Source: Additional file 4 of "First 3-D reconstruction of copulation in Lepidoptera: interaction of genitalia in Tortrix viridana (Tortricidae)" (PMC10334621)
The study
The authors examine how male and female genitalia interact in the green oak leafroller moth, using micro-CT models of pairs fixed during copulation, histology, confocal and electron microscopy. They also watch the male organ outside the female.

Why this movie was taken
The vesica (the membranous inner part of the phallus, normally everted inside the female) cannot be seen directly during copulation. Virgin males were exposed for 2 min to 2,2-dichlorovinyl dimethyl phosphate (DDVP) to induce eversion, then pinned by the wings, ventral side up, on foam. Ejaculated material was removed with forceps. Filming was in colour through a stereo microscope with a DSLR camera; there is no staining or fluorescence. The vesica is tubular when everted, with an apical pad-like diverticulum bearing a few spine-like setae (cornuti). The movie opens with a title card naming one male; the related figure shows two males, in ventral and right view, so the number of animals and views is unsure. No time scale or scale bar is given.

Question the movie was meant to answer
What, if anything, do the vesica, its diverticulum and the cornuti do once outside the body, and how?

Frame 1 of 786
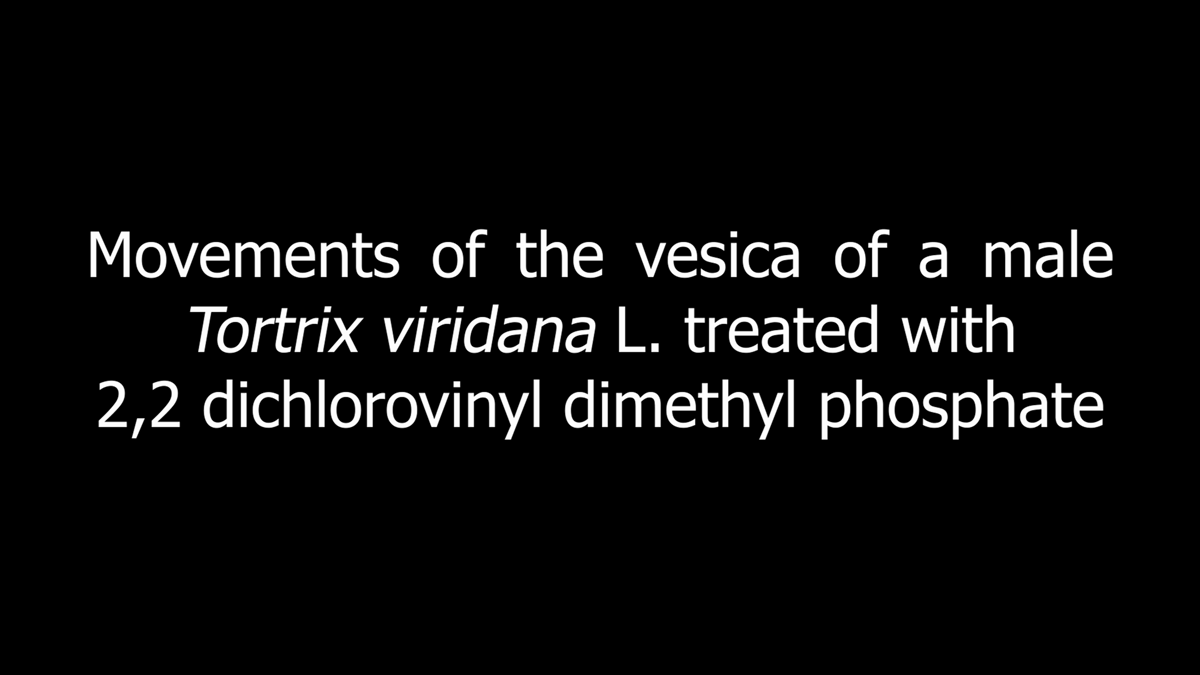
The male green oak leafroller carries its vesica folded inside the phallus, a sclerotised tube. During mating it everts the vesica into the female's genital tract, where the male's secretions and sperm are delivered in a spermatophore. In other moths, haemolymph driven by abdominal and genital muscles inflates this thin cuticular sac, and muscles help withdraw it. In this species the everted vesica is a tube whose tip bears a pad-like diverticulum with a few cornuti, spines that might grip, stretch or brace against the female's wall.

The female hides all this, so the experiment brings the organ outside with DDVP. This organophosphate blocks acetylcholinesterase, so acetylcholine persists at the insect's central synapses. Motor neurons, which in insects mostly excite muscle with glutamate, are then probably driven to fire excessively, contracting the muscles that pressurise and move the phallus. Any motion will therefore show what the organ can do mechanically, but not the timing or sensory control of real copulation. Rhythmic swelling would point to pressure pulses, whereas local bending or spine movement without swelling would suggest direct muscle pull.

The organ's state is still unknown, because this frame is only a title naming one DDVP-treated male and shows no animal.

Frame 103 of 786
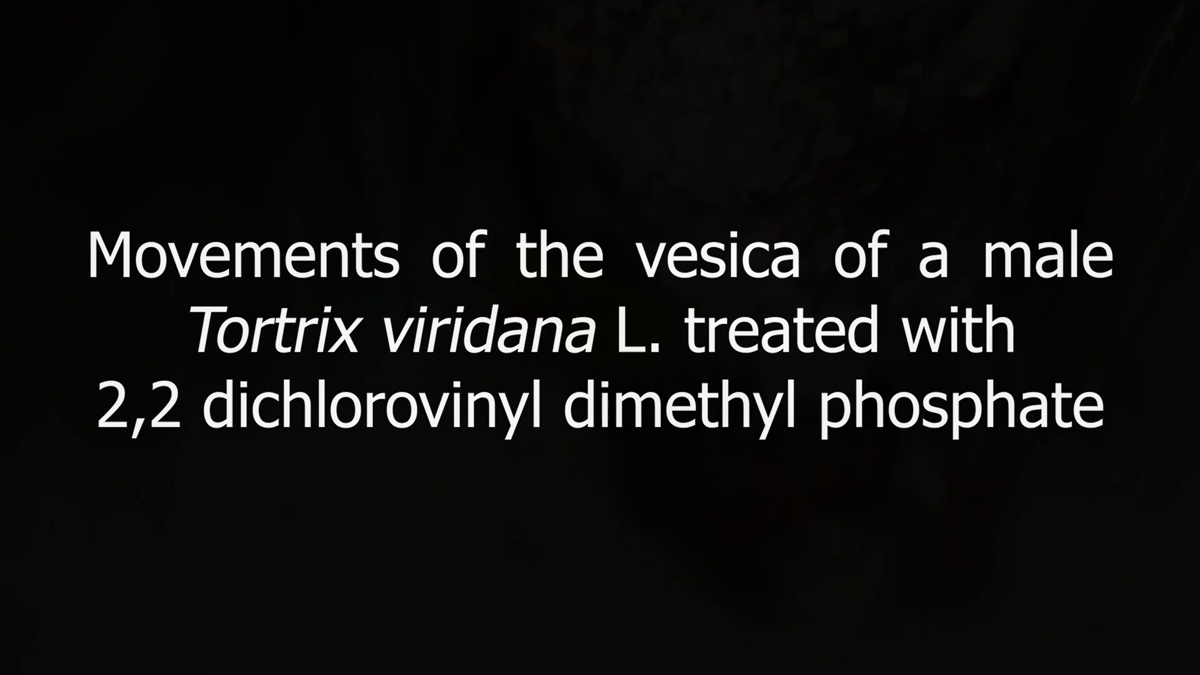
The male's vesica still cannot be read, so this interval tells us nothing yet about eversion, swelling or spine movement. The title is only beginning to dissolve into the footage, and a faint, dark shape, probably the tip of the male's abdomen with its genitalia, is too dim for the phallus, diverticulum or cornuti to be told apart. The change in brightness is a video fade, not a response of the animal.

The roughly one hundred frames spent on the title also do not count as time in the organ's activity. Because the male was exposed to DDVP and pinned before filming, the vesica will probably already be everted when it appears, in which case the movie would show how an extended organ behaves rather than how it unfolds from the phallus.

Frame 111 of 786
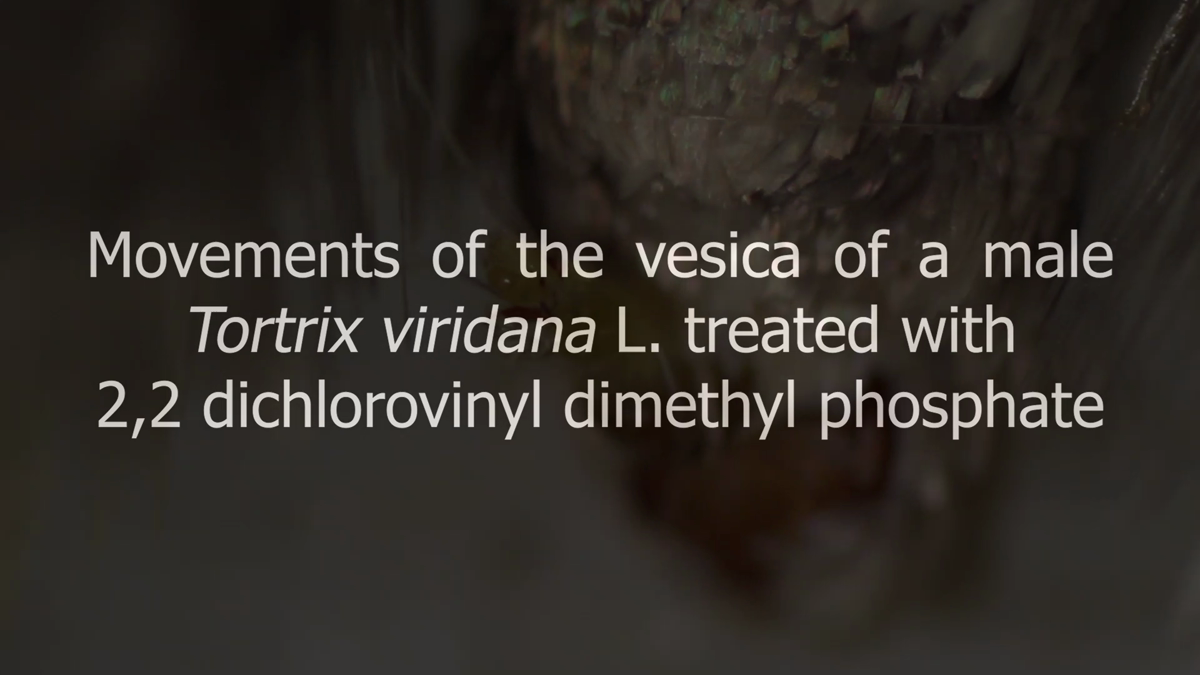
The male's abdomen now comes into view, with its scale-covered ventral wall leading toward a darker, bare terminal region. That region is probably the sclerotised genital cuticle, whose tanned, cross-linked proteins make it stiff enough to anchor muscles and support the soft vesica. A paler, translucent structure projects obliquely beside it, behind the title. It could be the everted vesica or part of the phallus, since thin, lightly tanned cuticle with fluid inside would transmit light this way, but neither its tip nor any cornuti can be made out.

If it is the vesica, eversion happened before this footage, as expected after the DDVP exposure. The abdomen and genital region keep the same outline and position while the fade brightens, so there is no sign yet of a pressure pulse or muscle-driven bending. The blurred genital region and overlying title could still hide small movements.

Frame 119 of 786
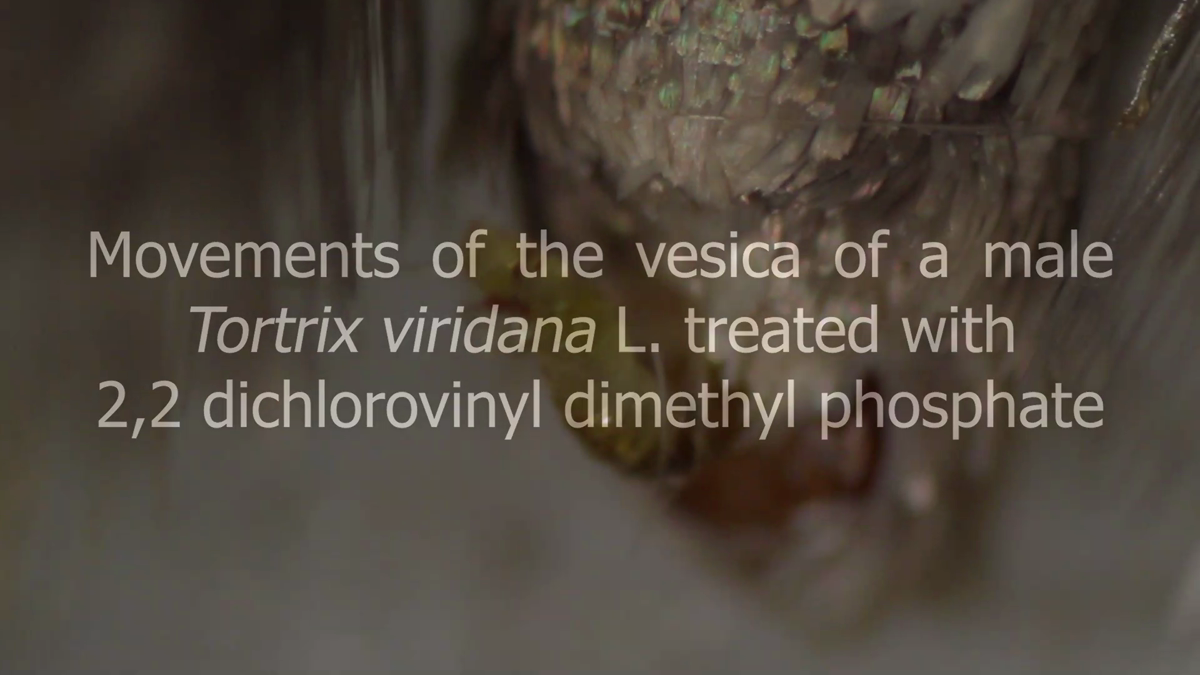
The male's genital apparatus makes its first visible movement here. It is still through the first half of the interval, then within a few frames the tail-end edge of the dark, sclerotised cuticle draws back toward the abdomen, and the base of the translucent tube comes into view beside it as a rounded bend. The scale-covered abdomen keeps its place, so the motion is local to the genitalia, not a shift of the whole animal, and the brightening fade cannot move these edges.

Rigid cuticle and tube shift relative to each other, which suggests that muscles between the genital sclerites and the phallus are contracting, probably under the excessive motor drive caused by DDVP. A pressure pulse could also push the tube base outward, but the lettering hides too much of its width to judge swelling. The tube is probably the everted vesica, perhaps with part of the phallus. Small dark points near its free end could be cornuti, though they are too indistinct to show independent movement.

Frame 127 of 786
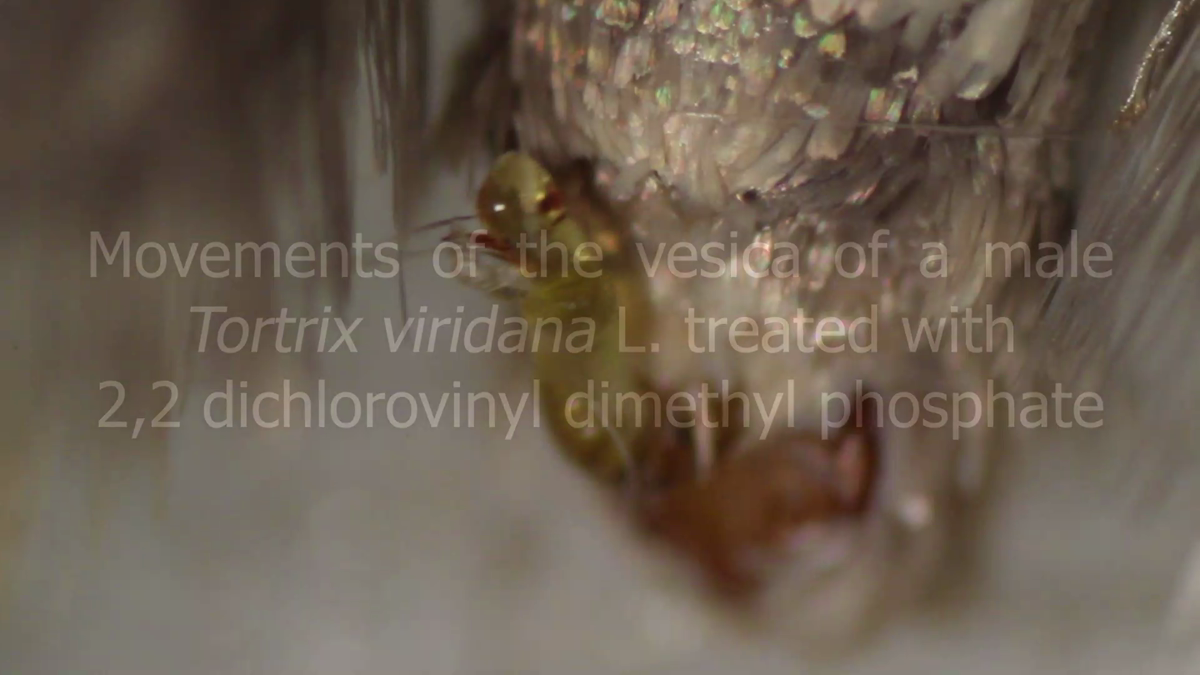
The male's everted organ bends, and the swing is followed by a shift at its base. Its free end first swings quickly toward the abdomen, straightening the oblique tube along the body. It then drifts partly back outward, as the dark genital cuticle extends tailward again and the tube's base shifts outward with it. The earlier retraction of that cuticle was therefore reversible. The scaled abdomen stays put, so muscles moving the phallus are probably cycling under DDVP-driven motor activity. Unequal muscle pull or fluid pressure along the vesica could add to the bend.

The rounded end now shows two dark, tanned structures, one on the abdomen side and one blade-like on the opposite side. The blade is probably a cornutus, because cornuti are stiff, tanned spines. A much longer, finer filament beside it is less likely to be one, and may be a hair or a strand of secretion. These structures appear as the end turns and comes into focus, so active spreading is not shown. The shaft does not clearly widen, giving no good evidence for an inflation pulse, and it may include some of the phallus as well as vesica.

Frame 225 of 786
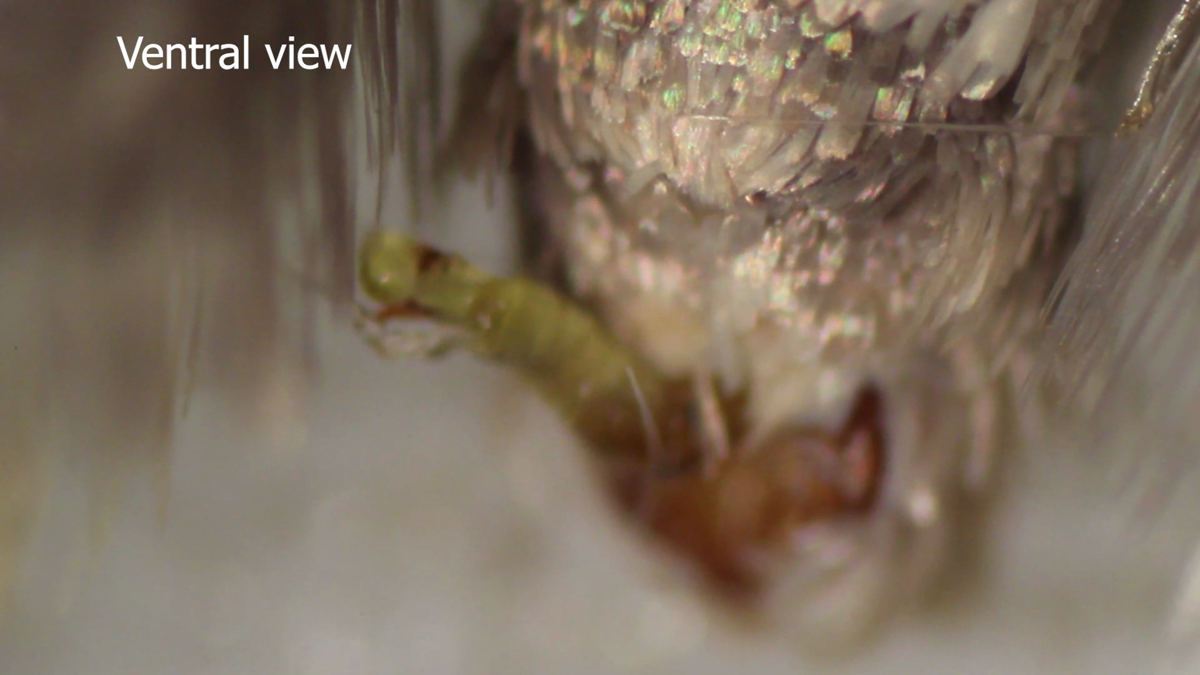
The male's vesica goes through a slow hold, an outward sweep and then a quick reversal toward the head, so the organ keeps moving well after eversion. It first pulls in close to the genital base, appearing short and thick with its tip toward us, and barely moves for about thirty frames. Over roughly the next twenty-five it appears longer and sweeps away from the abdomen. Foreshortening could explain much of this length change, so it is not proof of inflation.

The dark genital cuticle hardly moves during most of that sweep. Only as the sweep ends does it draw back and expose the rounded tube base, and the shaft then swings headward within about eight frames before the base is covered again. As in the first swing, retraction of the cuticle goes with the stroke toward the abdomen, not with extension, which suggests that one set of phallic muscles drives both.

The shaft bends within its own length and shows transverse folds, which suggest flexible cuticle shortened on one side, by muscle or uneven pressure. At the tip, the tanned patches bearing or adjoining the probable cornuti lie close together during the hold, then separate as the pad lifts. This may be the diverticulum opening against the spines, though turning of the tip could exaggerate it.

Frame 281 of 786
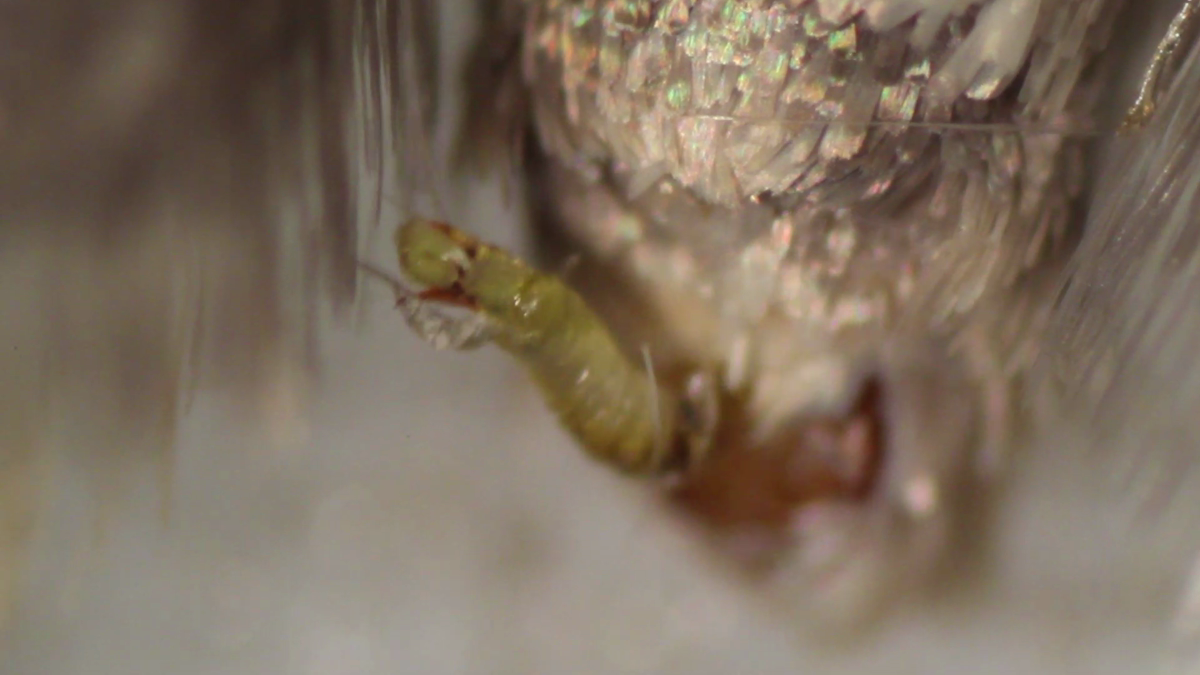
The male's vesica first moves at its tip alone, then the genital base follows with a quick stroke. For about fifty frames the dark genital cuticle and tube base stay almost still while the tip draws slightly inward and turns, most of it in the first half. A tip that moves over a quiet base is not simply being carried by the phallus. The vesica therefore probably bends or twists itself, by its own muscle or by uneven fluid pressure, although elastic recoil after the previous stroke could also contribute.

Within the last few frames, the dark cuticle draws back again, exposing the rounded tube base, and the shaft steepens toward the abdomen and curves more. The tip does not extend, so this again pairs cuticle retraction with the start of a headward stroke, probably by muscles acting at the root of the phallus. The blade-like, probable cornutus stands clearer as the tip turns, without evident spreading of its own. The pale film beside it could be diverticulum membrane or leftover ejaculate. Sharper focus prevents a firm reading of swelling.

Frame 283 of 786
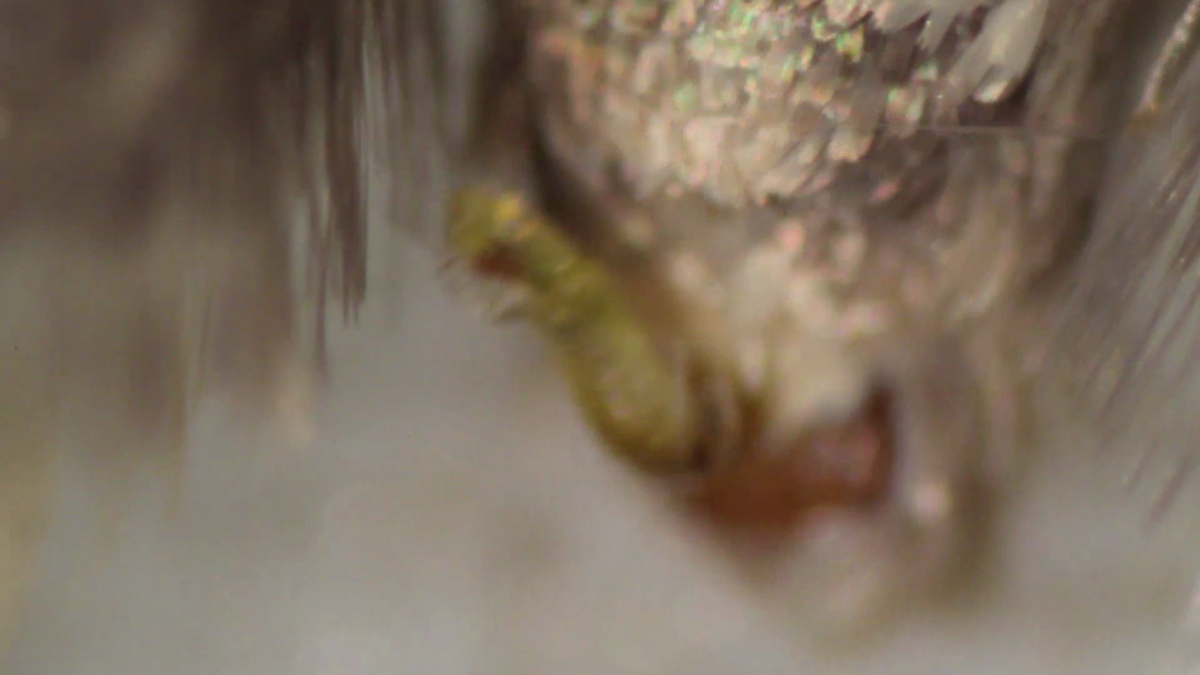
The male's vesica continues the stroke toward its abdomen, pivoting about its root. The tip travels roughly three times as far as the base, and the shaft steepens by about ten degrees while keeping much the same length. A rod that turns about its base fits muscles swinging the phallus, and the rounded tube base stays exposed beside the drawn-back genital cuticle, as it was when the stroke began.

Focus drops between these frames and the whole view shifts slightly, abdomen included. That shift is small beside the tip's travel, so it cannot account for the swing. The tip moves in the direction it had already started, which favours one continuous stroke, although a refocus or cut between the two frames cannot be fully excluded and the speed should not be used to infer a muscle twitch.

Unchanged shaft length gives no support for a lengthening pressure pulse, and blur hides any small change in width. The diverticulum's dark patch remains at the tip, but the probable cornuti are too blurred to show whether they moved.

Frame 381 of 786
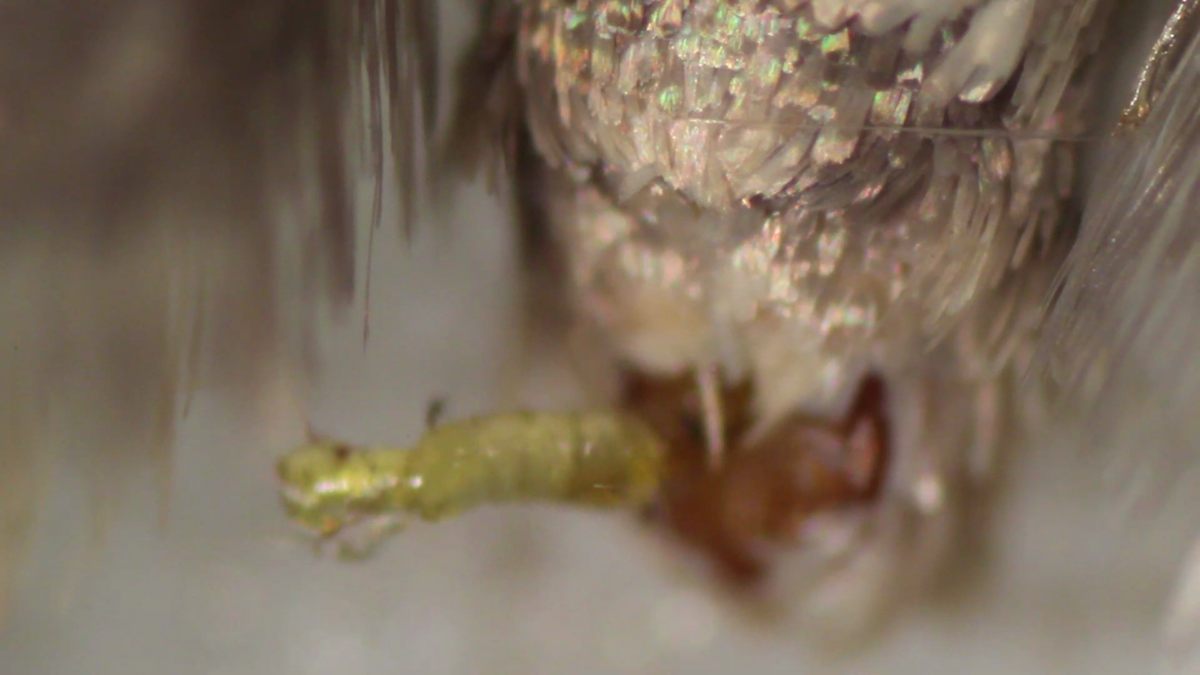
The male's vesica repeats its hold-and-sweep pattern, but now makes its widest outward swing so far. It first completes the headward stroke and folds close against the abdomen, as the dark genital cuticle extends tailward. It then holds nearly still for about thirty frames, short and thick with its tip facing us, before sweeping out until the shaft stands roughly perpendicular to the abdomen.

The genital cuticle barely moves during this outward sweep, as in most of the previous one. Retraction of the cuticle therefore belongs to the headward strokes seen so far, and the outward sweep must have another driver. Phallic muscle relaxing on one side and contracting on the other, fluid pressure straightening the tube, or elastic recoil could each move the vesica, or the phallus carrying it, outward.

The extended shaft shows regular transverse folds but no clear widening, and its apparent lengthening is at least partly the end of foreshortening. The paired dark patches stay closely spaced through the hold, then turn out of view, so independent cornuti movement remains unproven.

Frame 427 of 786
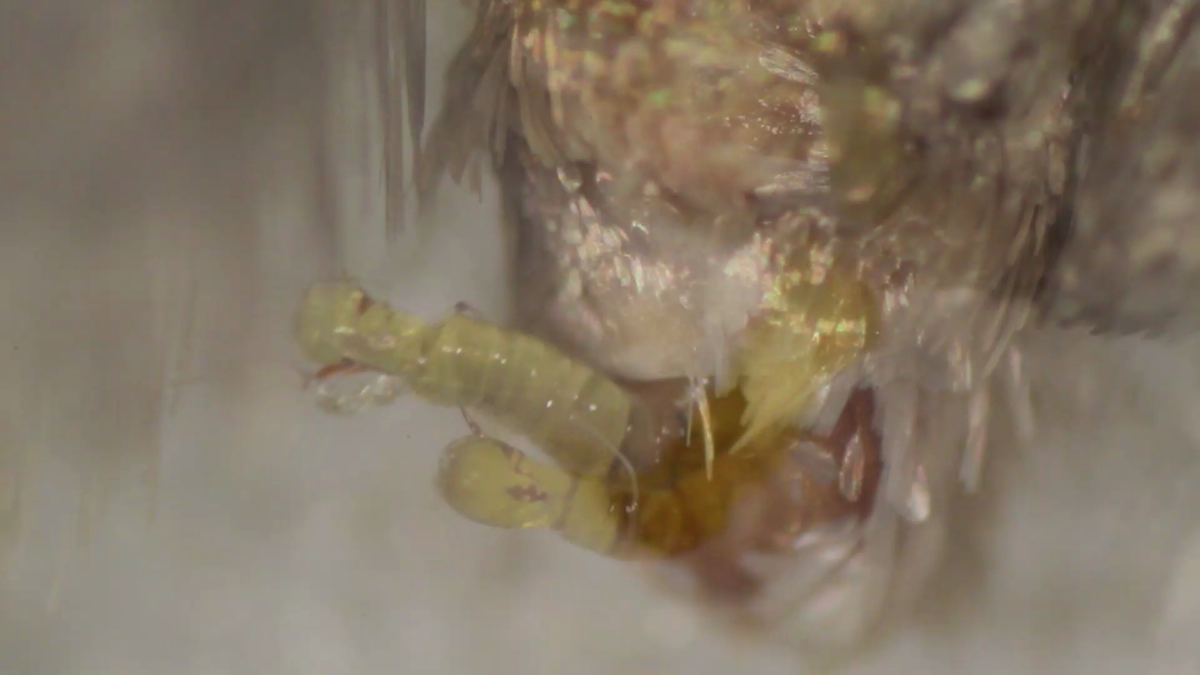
The male's vesica ends a long outward hold with a quick swing back toward the abdomen, so the wide extension was a held posture rather than a final limp one. For about thirty frames the shaft stays roughly perpendicular to the body. The rounded base then shifts slightly and the shaft tilts headward as a fairly straight rod, while the dark genital cuticle and scaled abdomen hardly move. Rotation near the base, with similar shaft length and width, favours phallic muscle pulling on the organ's root over an inflation pulse. Recoil of stretched membrane could also return it.

A tanned spine, probably a cornutus, and the pale film beside it travel with the tip. Their apparent sharpening includes refocusing, so active spine movement is still unproven.

The second, bulb-tipped organ comes from a dissolve into another clip. It is not a swelling or branch of this vesica, and may show another view or male.

